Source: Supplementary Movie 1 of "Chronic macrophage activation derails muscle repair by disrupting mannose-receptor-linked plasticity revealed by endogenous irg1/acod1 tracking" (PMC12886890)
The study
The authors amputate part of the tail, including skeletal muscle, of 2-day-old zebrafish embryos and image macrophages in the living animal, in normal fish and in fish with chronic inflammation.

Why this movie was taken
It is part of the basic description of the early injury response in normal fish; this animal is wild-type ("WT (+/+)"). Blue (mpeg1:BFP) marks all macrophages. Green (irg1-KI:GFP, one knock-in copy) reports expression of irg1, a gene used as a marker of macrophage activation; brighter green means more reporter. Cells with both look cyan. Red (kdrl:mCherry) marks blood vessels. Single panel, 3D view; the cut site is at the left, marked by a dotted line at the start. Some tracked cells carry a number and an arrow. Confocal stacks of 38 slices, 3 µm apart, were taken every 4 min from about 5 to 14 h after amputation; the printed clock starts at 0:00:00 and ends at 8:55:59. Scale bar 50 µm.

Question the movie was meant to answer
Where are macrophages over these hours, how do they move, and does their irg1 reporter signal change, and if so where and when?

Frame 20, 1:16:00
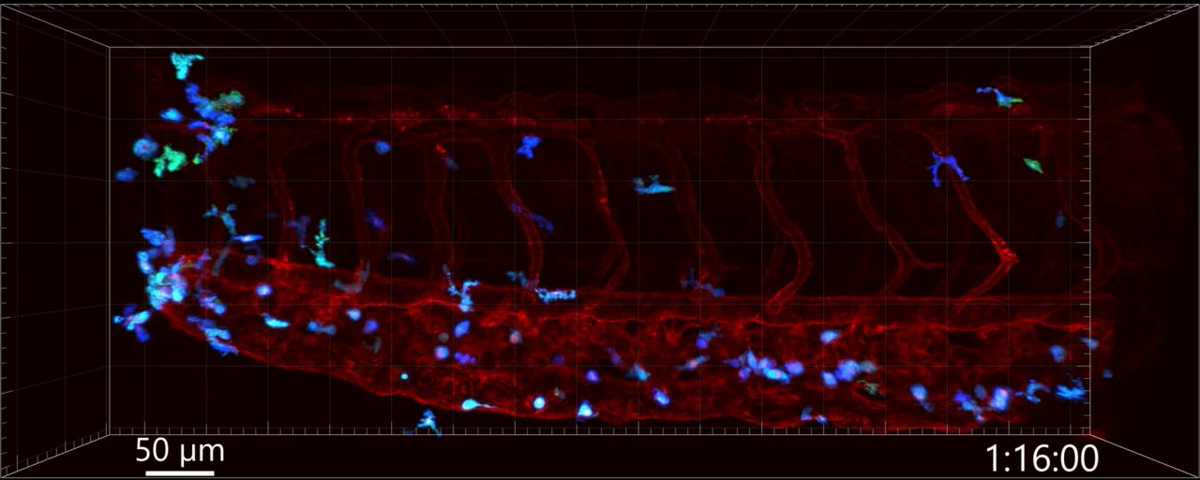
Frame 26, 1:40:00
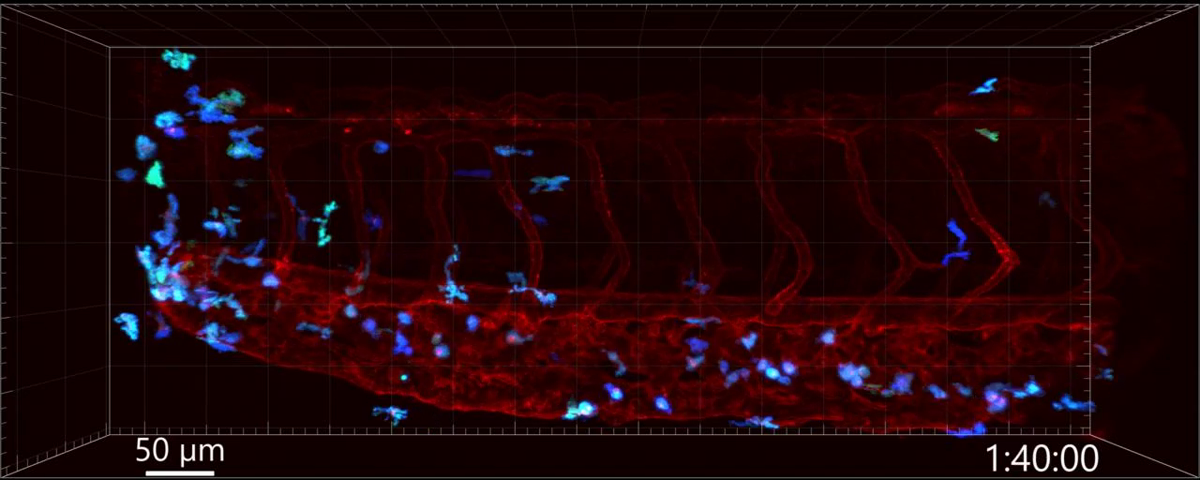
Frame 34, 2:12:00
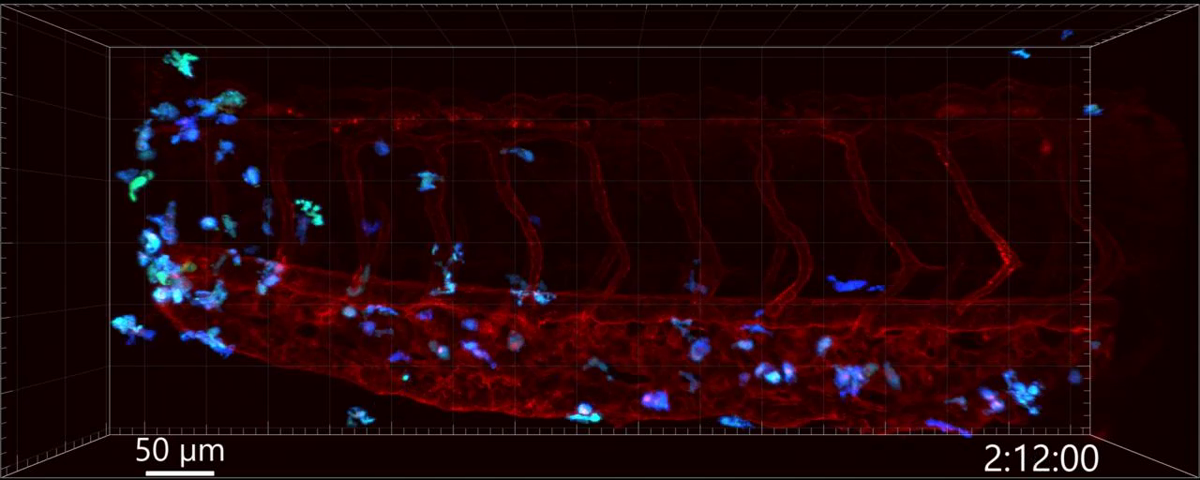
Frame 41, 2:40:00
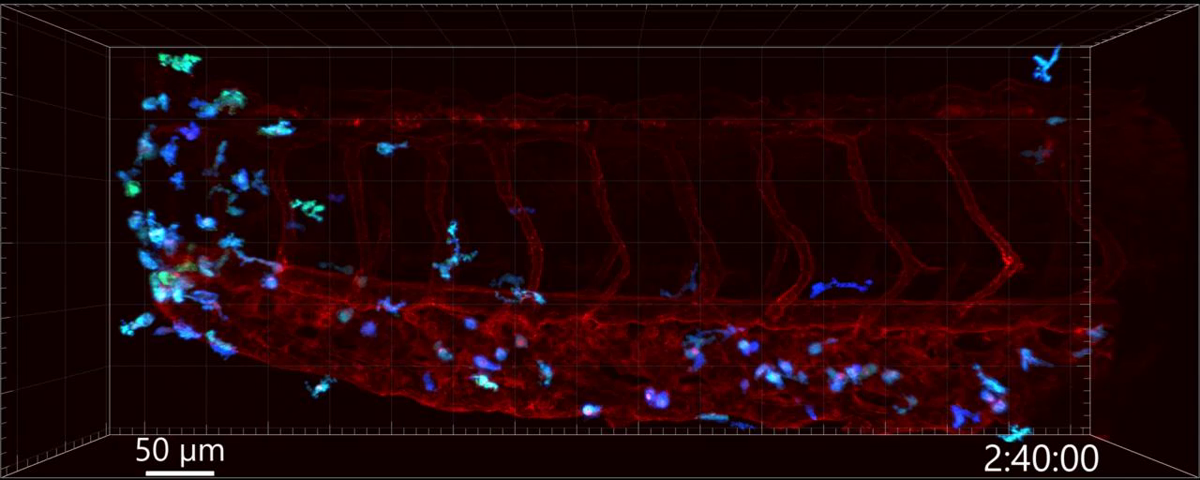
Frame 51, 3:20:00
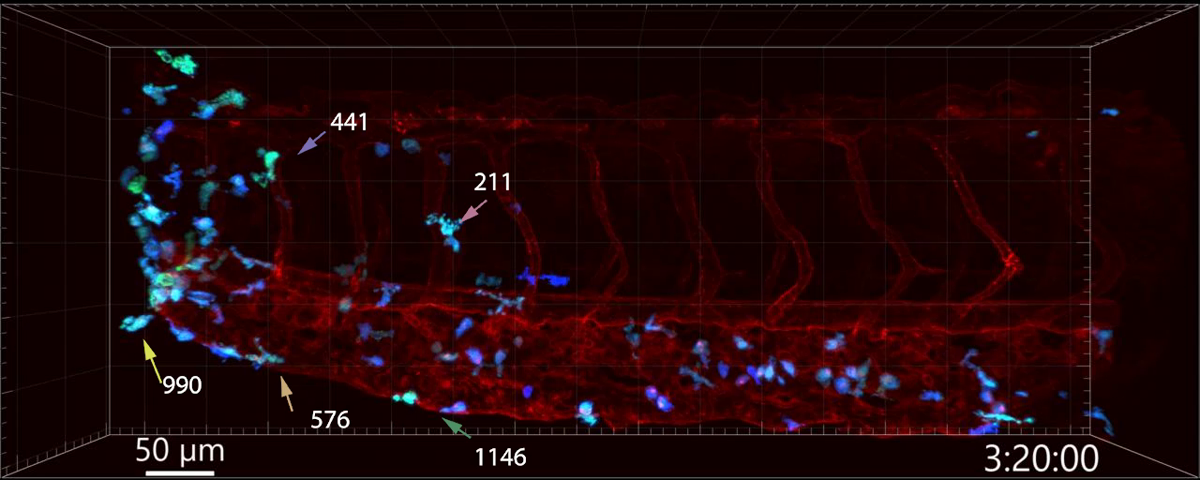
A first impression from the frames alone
One debris-like vessel knot is visited by a reporter-low macrophage that leaves it, then hours later by reporter-bright macrophages, and shrinks. Seen: the bend of this vessel is mCherry-bright from the first frame. A mostly BFP macrophage passes along it and curls near it at about 1:16-1:44, then leaves with the knot still bright. From about 6:04 several reporter-positive macrophages gather there, and at about 8:00-8:04 the bright area drops by about two-thirds as one departs carrying more mCherry. Inference: the same target meets two macrophage states with different outcomes. Activation may favour clearance, or the knot may only later have become 'edible', for example if its endothelial cell died late.

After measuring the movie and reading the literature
One macrophage likely strips red from a vessel
In one injured zebrafish tail, a bright knot on a blood vessel far from the wound lost about 70% of its excess red after one macrophage sat over it for two hours and left carrying more red than it brought; why that cell and not an earlier, briefly overlapping one took it up cannot be told from a single event.

What cannot be tested comes first: this is one knot in one fish, shown as a 3D rendering, without depth, a death marker or a second vessel-labelled movie. Cause is therefore open.

A vessel far from the cut has a bright kdrl:mCherry knot at its bend. The first reader said a reporter-low macrophage visited and left it, and that reporter-bright macrophages later shrank it. The shrinkage is real; the first visit, as timed, is not contact. That cell stays about 20 µm away. A better candidate was missed: at frames 82-85 another BFP-rich cell lies across the knot in projection for about 16 minutes and moves off with almost no red. It is not a clean negative, because the knot dims from 14.7k to about 11k around that visit.

Next, a reporter-positive macrophage already carrying red covers the knot from about frame 91 to 121. When it leaves, away from the cut, the knot's red excess has fallen from 11.2k to 3.3k, about 71%, and stays low. The final three-frame fall, 4.6k, exceeds the largest of 92 macrophage-free three-frame falls, 2.6k, although part of it is the loaded cell leaving the box. The upper part of the same vessel and the aorta do not change. The cell's own red rises from 1.2-2.9k to about 4.4-7.4k. The direction fits transfer; the sums do not balance.

Two other cells came close. One, brighter in the reporter, left with no red. I first read this as evidence against activation, but the knot was already covered by the taker and the visitor's separable body stayed about 5 µm or more from uncovered knot, so it tests nothing beyond bleed-through. Cell 1374 arrived loaded and showed no clear gain. So 1 of 4 cells followed near the knot gained red, and only one other overlapped it while it was free.

My reading is that one macrophage took up vessel-derived material, at about 70%. Activation, previous feeding, dwell time and late ripening of the target cannot be separated; dispersal of the knot under a loaded cell remains about 20%.

The paper does not report this. Supplementary Fig. 10 shows the same field for migration and activation; Fig. 4 has no vessel channel. Zebrafish microglia clearing apoptotic brain endothelium is published, and activated macrophages gather at ruptured trunk vessels. What is left as new is one trunk instance with a reporter readout. Original z-stacks, a death sensor and repeated single-cell ablations would decide it.

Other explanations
1. irg1 activation favours clearance: about 20%, compatible with the best explanation. For: the reporter-low overlap left nearly empty, the taker is reporter-positive. Against: one cell each and very unequal dwell. The red-free reporter-high visitor looks like counter-evidence, but it met an already covered knot, so it is not a fair test.
2. The knot became edible late: about 35% as the reason for timing. For: condensation and brightening at frames 70-81, before uptake. Against: the reporter-low cell came after condensation.
3. A previously fed phagocyte: about 25%. For: the taker arrived with cargo. Against: 1374 was also loaded and showed no clear gain, though it too met an occupied knot.
4. Endothelial rearrangement or dispersal, with a red-loaded cell merely lying above: about 20%. For: macrophage-free swings of 8-17k, fall around the low visit. Against: the final fall exceeds every macrophage-free fall measured, persists, and comes with cargo gain.
5. Focus, bleaching, drift or rendering: about 8%. Against: stable controls. For: processed Imaris rendering.
6. Bleed-through into red: about 2%. The brightest reporter cell has near-zero red.
Reasons 1-3 overlap and need not sum to 1.

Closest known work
PMC6031709 (opened), nearest: live kdrl imaging in zebrafish brain shows microglia engulf and clear apoptotic endothelial cells. Same: phagocyte removes vessel-derived label. Differs: brain pruning, vessel lost, no activation reporter. Left as new here: one trunk instance, far from a wound, vessel persists, with an irg1 reporter read in the same cells.
PMC5493593 (opened): macrophages at hypoxia-ruptured trunk vessels are mostly tnfa-positive and aid repair; the passages read do not describe cargo removal.
PMC3795766 (opened): endothelial apoptosis in eye-vessel pruning; pruning does not need macrophages.
PMC4912690 (abstract only): corpse uptake primes Drosophila macrophage inflammatory response.
PMC7612538 (abstract only): Drosophila macrophages vary in efferocytosis.

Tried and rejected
The claimed early visit as contact: about 20 µm away. My own first reading, that a reporter-high cell which left empty argues against activation: withdrawn, because the knot was already covered by the taker and the visitor's separable body stayed about 5 µm or more from uncovered knot. The reporter-low cell as a clean 'no uptake': weakened by the knot's 14.7k to about 11k fall around its visit. Bleaching, focus and drift: local controls stable. Bleed-through: rejected. Population comparison of red cargo by reporter level: confounded by vessel overlap, labels and repeated counts, with class differences that shift in time, not used. Reporter-low cells over the haematopoietic plexus looking magenta: may be overlap with red vessel, not used. Replication: none possible. Literature: nine searches, none found this contrast.

